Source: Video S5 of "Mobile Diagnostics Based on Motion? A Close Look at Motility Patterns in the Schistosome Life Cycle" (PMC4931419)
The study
The authors examine video recordings of the life stages of the parasitic flatworm Schistosoma mansoni, and of two harmless model organisms, to ask whether movement patterns could help identify parasites with simple microscopes and computer vision.

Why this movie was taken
It is part of the description of adult worms, which were obtained from experimentally infected mice and kept in vitro in a nutrient solution containing RPMI and red blood cells. Adults have an anterior and a posterior sucker. Single view, transmitted light, with no stain or fluorescent marker described for this recording; microscope with 4× objective and Sony video camera, 40× magnification, recorded on VHS at 15.63 frames per second and later digitized. No clock or scale bar is visible; the playback time base of this file is not stated.

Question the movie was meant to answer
What movements do adult worms show in medium containing red blood cells, and how do they interact with the medium?

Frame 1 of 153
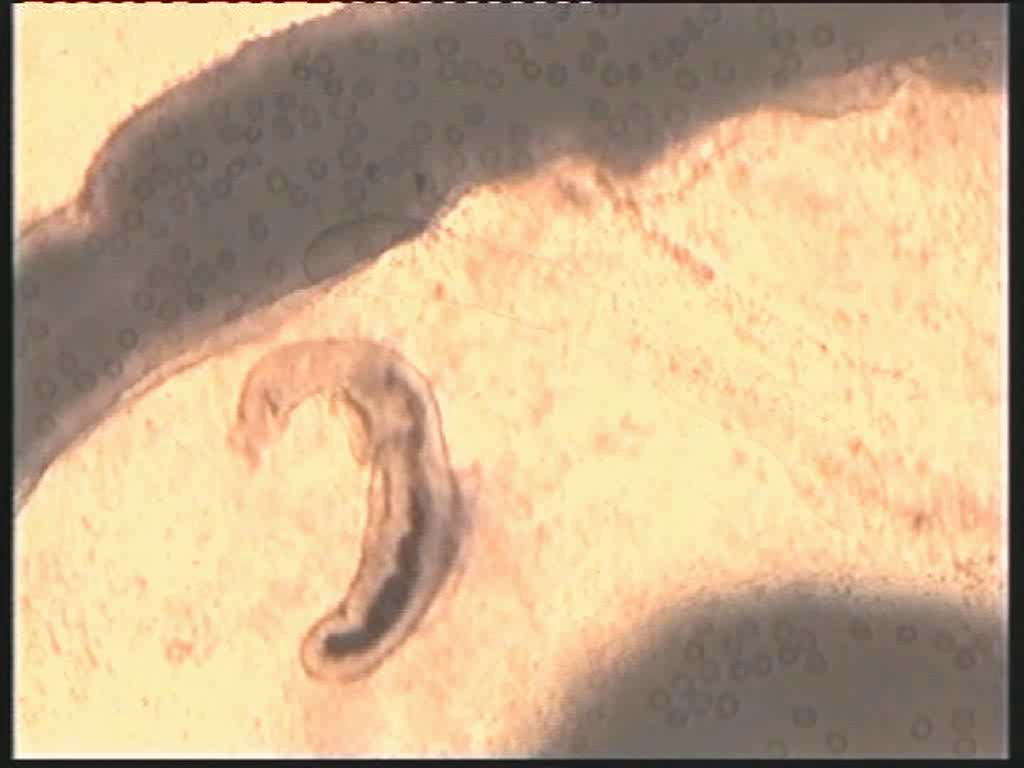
The system is a living *Schistosoma mansoni* worm, a blood fluke kept in medium with red blood cells, its natural food. In schistosomes generally, circular, longitudinal and dorsoventral muscles squeeze a fluid-filled body without a rigid skeleton, so segments can lengthen, shorten and bend. Suckers provide grip, and a muscular oesophagus pumps blood into a blind gut, where digested haemoglobin leaves dark haemozoin. The recording asks how these muscles move the worm and how it handles the surrounding cells.

Here the worm is bent into a hook, which suggests its longitudinal muscles are shorter along the concave side, though one frame cannot separate active contraction from a resting curl. Dark material, probably haemozoin-rich gut contents, fills the axis toward the rounded end, indicating previous blood feeding. The pale, tapering, irregular end is probably the head with its suckers, but neither sucker can be resolved with confidence.

Reddish specks around the worm are probably red cells and their clumps. The broad opaque masses nearby may be host tissue, clotted blood or other worms; the rings over them are too large relative to the worm to be assumed red cells. Feeding, attachment and locomotion cannot yet be judged.

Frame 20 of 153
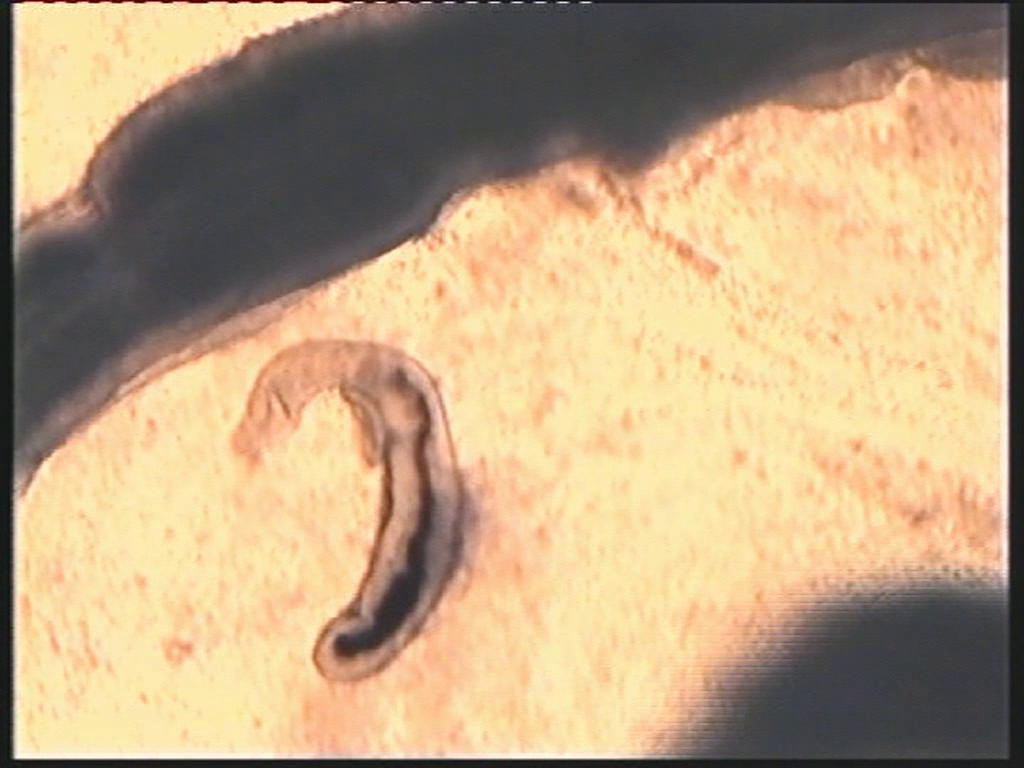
The large opaque body at the lower edge is now moving. It holds nearly still at first, then quickly pulls its flank away from the small worm late in the interval. Red cells along its margin smear, but those farther off barely shift, so stage movement is unlikely. It is probably part of a larger adult contracting its body-wall muscles, which weakens the tissue and clot readings. The other large body, probably another adult, stays put; its knobbly outer edge resembles male tubercles.

The small worm keeps its hook. Its head end changes outline slightly and its rounded end shifts a little as the neighbour moves, through weak contraction or displaced fluid. A thin second line runs inside the hook beside the black gut column. It forms the worm's own inner margin, with medium directly outside it, so it is more likely the edge or a fold of the body wall than a second caecum.

The rings fade out completely, so they were probably an overlapping previous shot; the gut's apparent darkening likewise is not evidence of feeding.

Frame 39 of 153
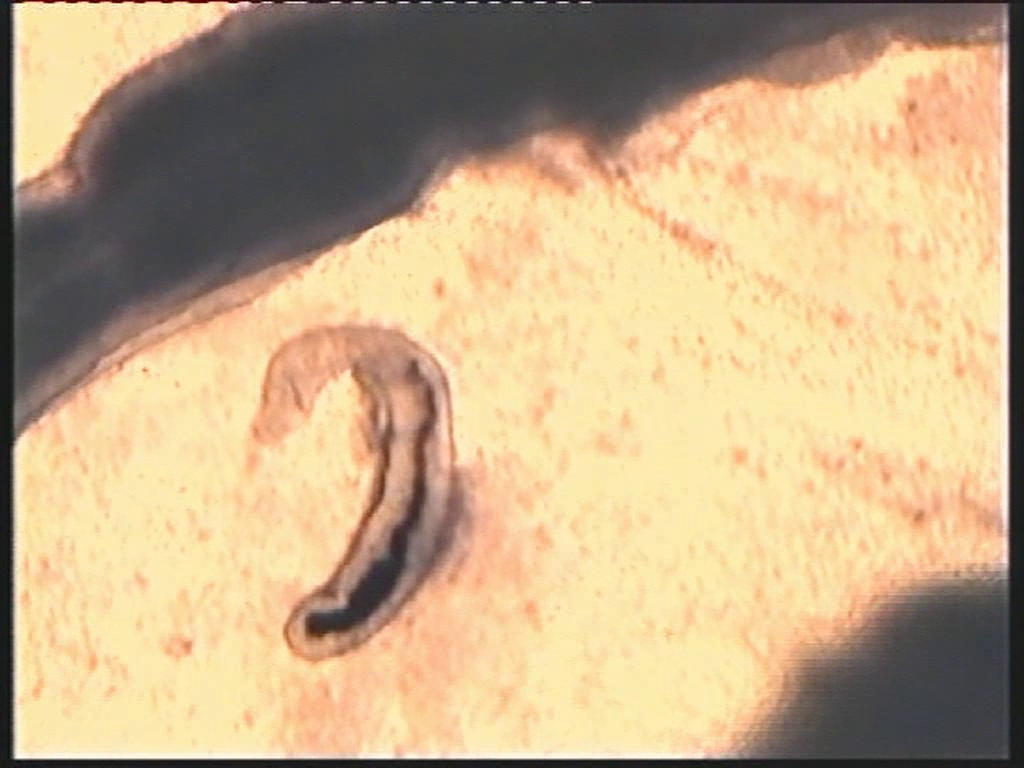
The large worm nearest the small worm's rounded end is probably cycling through body-wall contraction and relaxation. Its flank keeps withdrawing at first, then reverses and bulges partly back. As it turns, a second curved flank briefly enters below the small worm and leaves again, which would fit a travelling bend or another loop of the same animal, though the connection is out of view. Its direction reversal argues against passive drift.

The other large worm, still until now, draws its whole flank sideways in the second half of the interval. Red cells follow it, and not only the nearby streak: about a third of those in the open gap move the same way, while others among them hold position. The moving cells are probably suspended and carried in entrained fluid, and the still ones probably lie settled on the dish floor; cells sticking to the worm would explain the streak only.

The small worm swings its rounded end outward while its bend moves much less. Its hook and dark gut column barely change, so this is mostly rotation, probably driven by displaced fluid, although weak bending remains possible. No feeding or sucker attachment is evident.

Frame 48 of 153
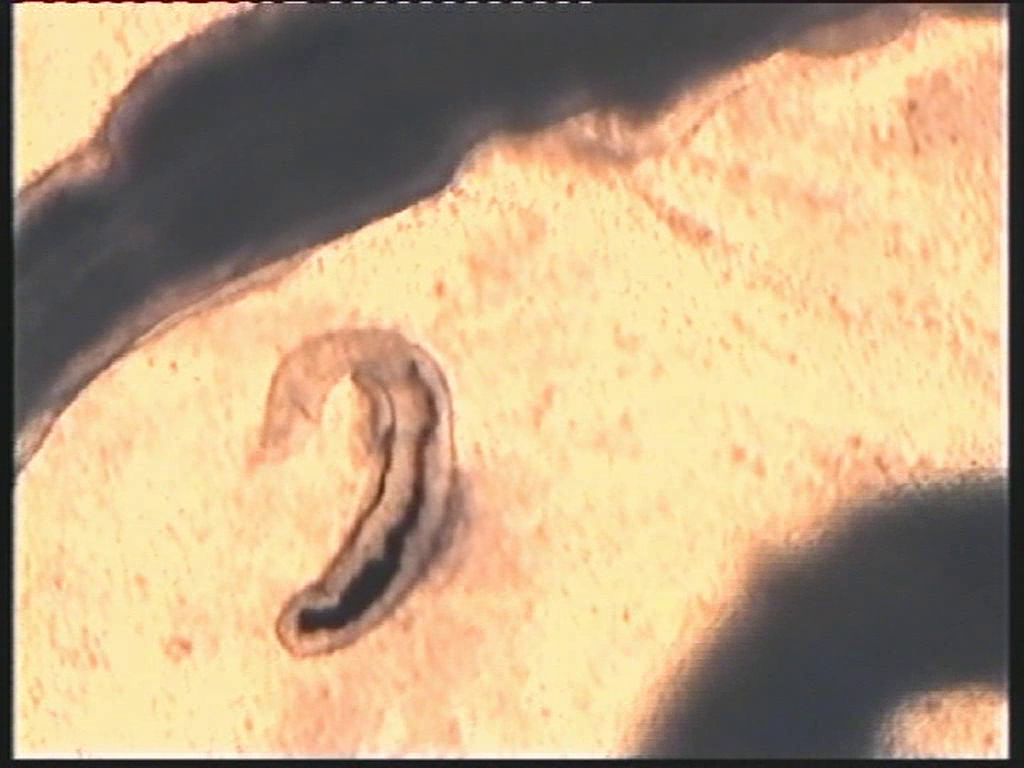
The large worm beside the small worm's rounded end is sweeping an arched bend of its body into view, probably by shortening longitudinal muscle on its inner side. Its outer flank advances steadily across the interval, and a clear gap then opens on the concave side, showing that this is a curved, band-like body. That supports the earlier loop idea over a simple local bulge. The flank covers part of a red-cell patch that does not shift, so the blurred worm probably passes above cells settled on the floor.

Other red cells do respond. In the gap between the two large worms about two cells in five move together, away from the advancing arch and toward the knobbly worm, among neighbours that stay still. The active arch is probably displacing fluid that carries suspended cells.

The other large worm slides further along its own length, its notch and bumps travelling together with little change in spacing. This looks more like traction or pulling from an unseen part than local shortening. The cell streak does not follow it lengthwise but edges sideways with the other suspended cells, so firm attachment is doubtful.

The small worm's rounded end edges slightly farther outward, with its hook and gut column essentially unchanged.

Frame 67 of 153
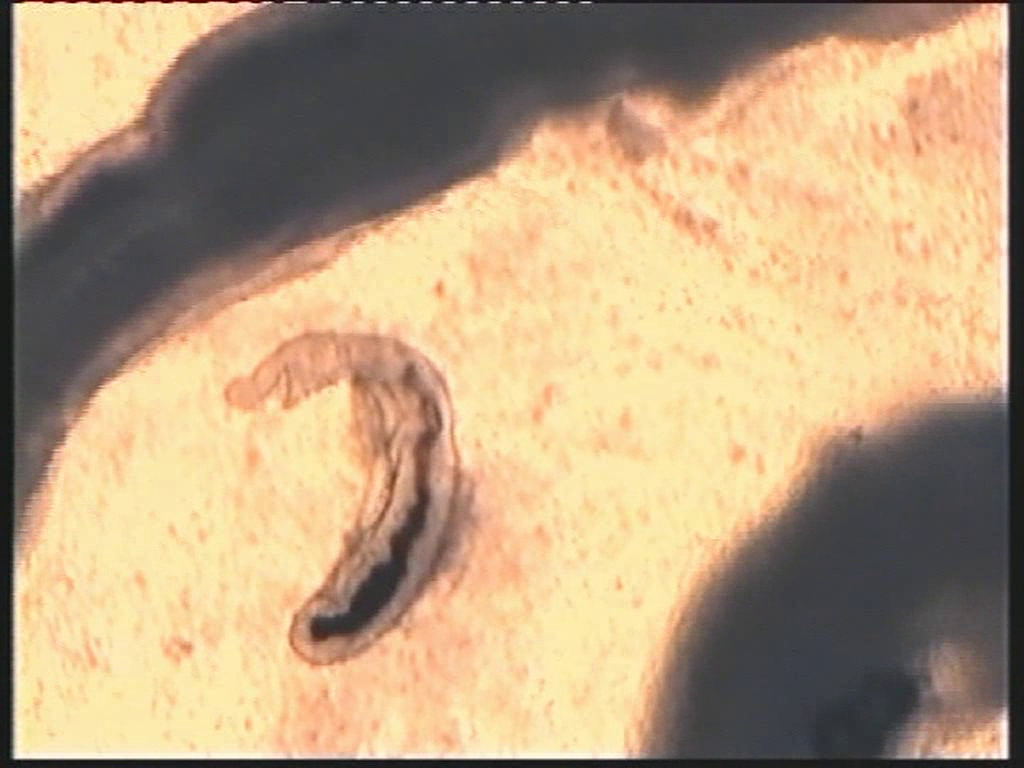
The small worm is now moving its front end under its own power, which revises the earlier view that passive displacement might explain its motion. The head end gradually lifts out of the hook, turning sideways while the rear body and its dark gut column shift only slightly. The tip rounds into a knob, probably the oral sucker, and the inner margin puckers into folds. Shortening of the outer longitudinal muscle would open the bend, and the folds suggest that the forebody is also contracting. Farther back, a thin membrane opens out inside the line that had formed the inner margin, so that line is probably a fold of body wall. This could be probing, but no grip or swallowing of red cells is visible; the red-cell clump near the tip stays where it was.

The large knobbly worm keeps sliding lengthwise, accelerating late; the red-cell streak does not go with it.

The other large worm raises its bend throughout, while its lower flank advances and then draws back. Settled red cells under it do not move, but suspended ones ahead of the crest are carried the same way as the crest. The gap inside its curve becomes partly filled by tissue, probably another part of its body or a partner.

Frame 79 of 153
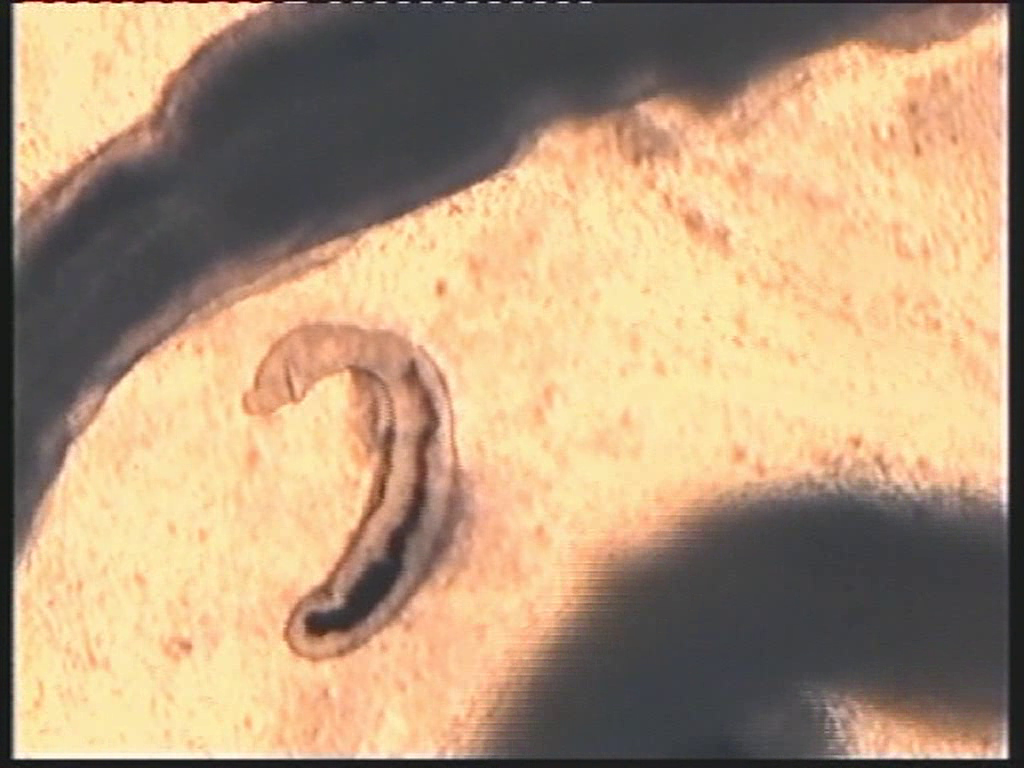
The large worm beside the small worm's rounded end is shifting its bend sideways, with a clear speed-up late in the interval. One flank advances toward the small worm while the crest draws back, so the whole arch travels rather than swelling; a moving wave of longitudinal-muscle shortening is likely, though a pull from the unseen body would look similar. The retreating crest uncovers red cells that stay almost where they were, so those cells are settled and not stuck to its tegument. In the gap beyond, over a quarter of the cells reverse direction and follow the retreating crest, among others that stay still. The knobbly worm slides only slightly meanwhile, so the arch is probably what draws this fluid.

The small worm partly reverses its head movement: late on, the tip curls back inward, the forebody thickens, and the inner pleats smooth out. Its forebody is probably re-bending as the wall muscles behind the folds relax, perhaps with a slight roll. The membrane along its inner side closes up again, leaving the single dark margin; this reversible opening fits a wall fold or a roll, and does not show a second gut branch. No feeding or sucker grip is visible.

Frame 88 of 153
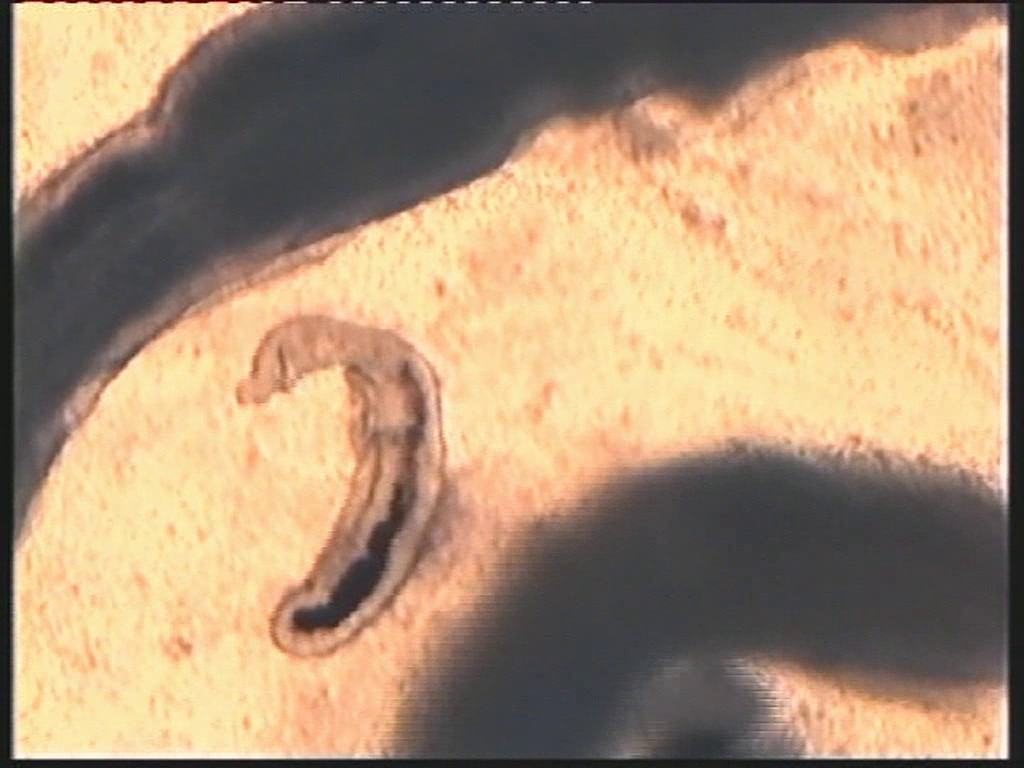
The small worm is reshaping its forebody and beginning to roll along its middle. Behind the knob-like tip the wall narrows and its pleats return, so the smoothing seen earlier was only a brief relaxation. Farther back, its inner body wall opens outward beyond the dark line that had marked its margin, and the front part of the black gut column pales while a faint crosswise crease becomes sharper. Wall and gut change together as the neighbour closes in, and the rounded end and outer flank are displaced away from it, so a roll caused by displaced fluid or light contact is more likely than squeezing of the gut; active twisting remains possible.

That neighbour, the large blurred worm, keeps advancing its flank, and its crest now rises instead of drawing back. The whole arch therefore moves outward, with its inner edge following, more like a bend being pushed or pulled from the unseen body than local swelling. Tissue emerges inside the curve, supporting another loop or a partner. Suspended red cells in the gap turn again and move away with the rising crest, while settled ones beside them hold still. The knobbly worm only creeps, and no feeding or sucker grip is visible.

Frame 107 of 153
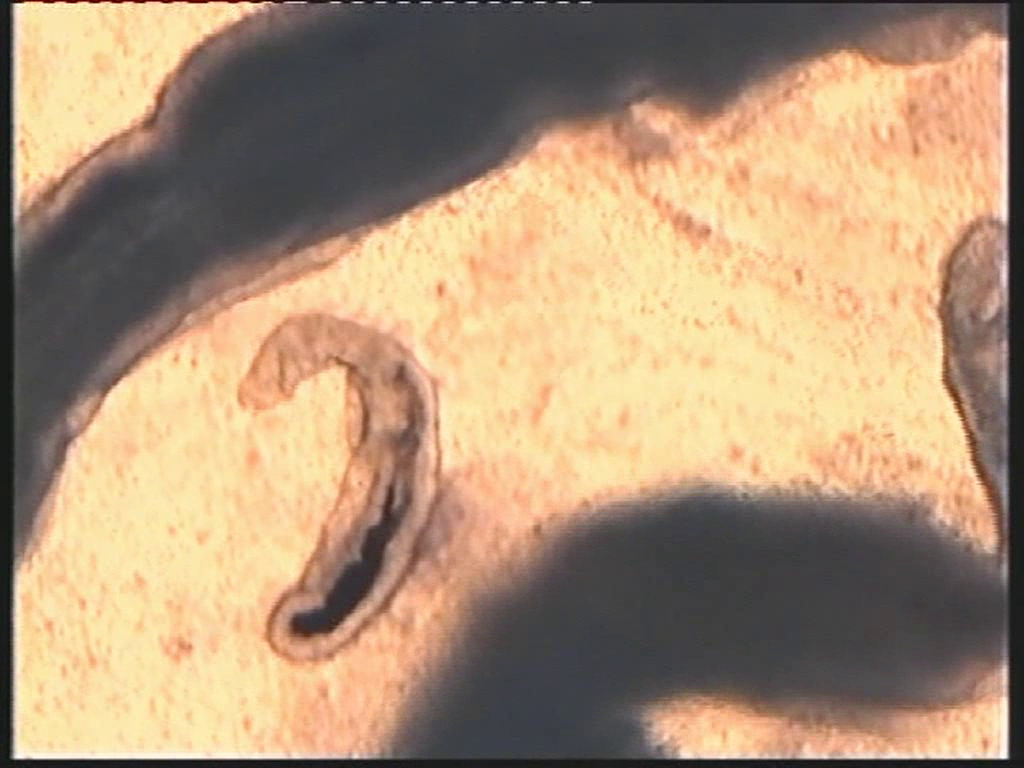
The large blurred worm now reverses its sweep. Its flank first advances farther toward the small worm, then withdraws almost to its starting place, while the crest soon sinks, fastest late. Tissue inside the curve also pulls away. Alternating longitudinal-muscle shortening along the body would produce this, though tugging from unseen regions remains possible. Red cells near the sinking crest come back into view, arguing that the tegument was passing over settled cells rather than sweeping them up; suspended cells in the gap drift back after it.

About midway, a paler, rounded end glides in beyond the crest and keeps extending, its long flank converging with the large worm. It may be that worm's own front end or a paired partner; a pale oval near the tip could be a sucker, but that is unproven.

The small worm shifts outward and back in step with its neighbour, supporting passive displacement, and stays rolled. Its inner wall now forms a broad pale lobe, and the front of the black gut column splits into two short dark arms near mid-body. These are probably the paired caeca; in schistosomes they reunite about halfway down the body [PMC4133383]. At the head, the narrow neck fills out and blunts the knob, suggesting local relaxation. The knobbly worm creeps; no feeding is visible.

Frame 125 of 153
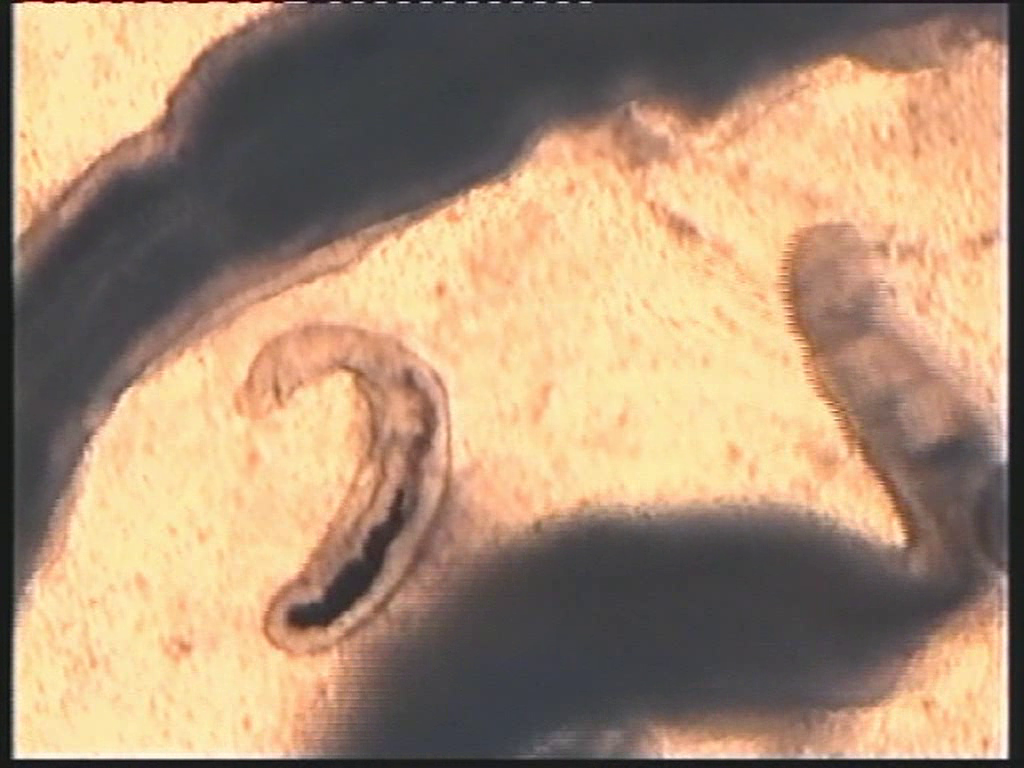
The large blurred worm is pushing a pale front section farther into the open medium. As more of it enters, a narrow neck joining it to the dark body comes into view, which makes it more likely the worm's own forebody than a partner. A dark crosswise band near its base fits the pigment-filled transverse gut at the end of the oesophagus [PMC4133383], and a bulge beside it could be the ventral sucker. In male schistosomes, a short forebody in front of that sucker leads to the broad trunk. The tip advances throughout and fastest at the end. The crest sinks further at first, then holds, while the trunk's flank draws back slightly and finally surges toward the small worm together with the forebody. Muscular elongation plus forward transport of the trunk would fit. The forebody's fine marginal teeth are interlacing, not spines.

The red-cell patch in the closing angle hardly moves, but some cells farther ahead of the forebody are pushed along before it; none is seen to be ingested.

The small worm straightens its tip, then curls it back into a narrower, pleated end. As its neighbour draws back, its inner wall closes and its mid-body gut line darkens again, best explained by rolling back; refilling of the gut is possible. The knobbly worm creeps.

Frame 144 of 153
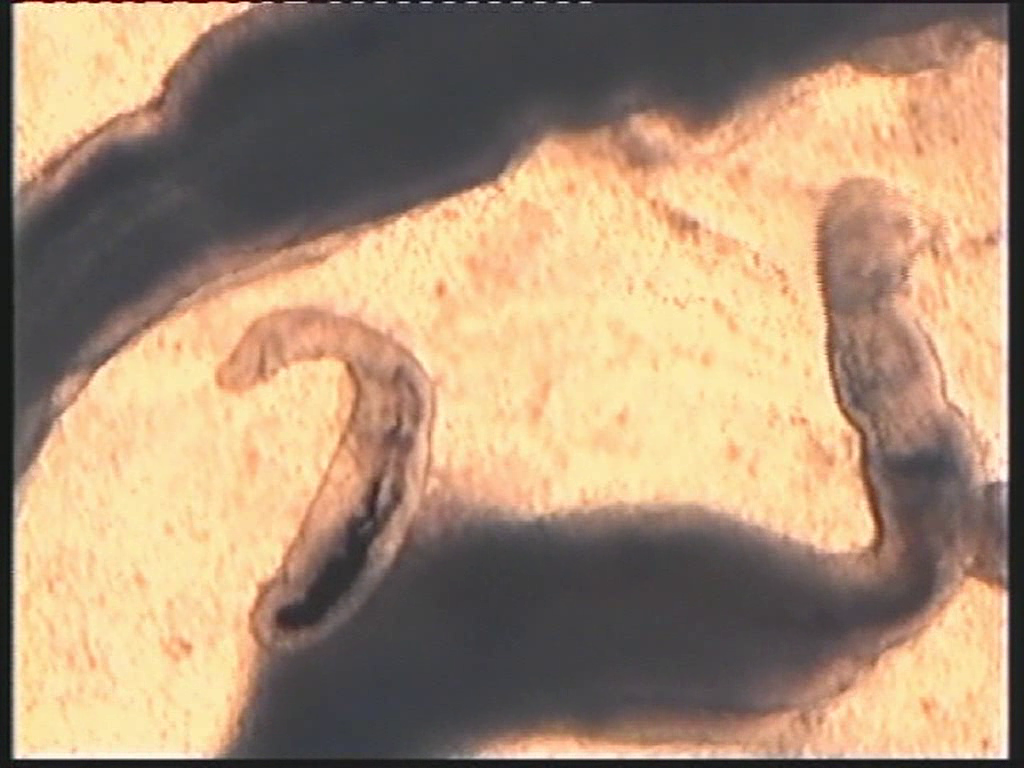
The large blurred worm is lengthening and raising its forebody while its trunk settles after a fast surge. The trunk's flank slides behind the small worm's rounded end early on, then slows. The forebody first swings on toward the small worm and slims by about a quarter, then turns back, straightens and extends by about a fifth, and a waist forms behind its rounded tip. Circular muscle narrowing it against internal fluid would explain the lengthening; stronger longitudinal shortening on its outer side would swing it upright. The trunk now tapers smoothly into the forebody, strengthening the single-worm reading, and the projecting bulge beside the junction fits a stalked ventral sucker.

The head now meets the red cells: as it swings back, a clump on its outer side moves ahead of it by about a third of the forebody's width, while a neighbouring clump stays still. The head is therefore pushing cells directly or through a thin layer of fluid; none is seen entering the mouth.

The knobbly worm's flank shifts abruptly as the neighbour surges, then almost stops, so displaced fluid may contribute as well as muscle.

The small worm is also displaced by the surge and rolls again, its inner lobe reopening and its mid-body gut paling. Its tip alternately extends and curls. The rear gut looks broader only where the neighbour's dark trunk lies behind it.

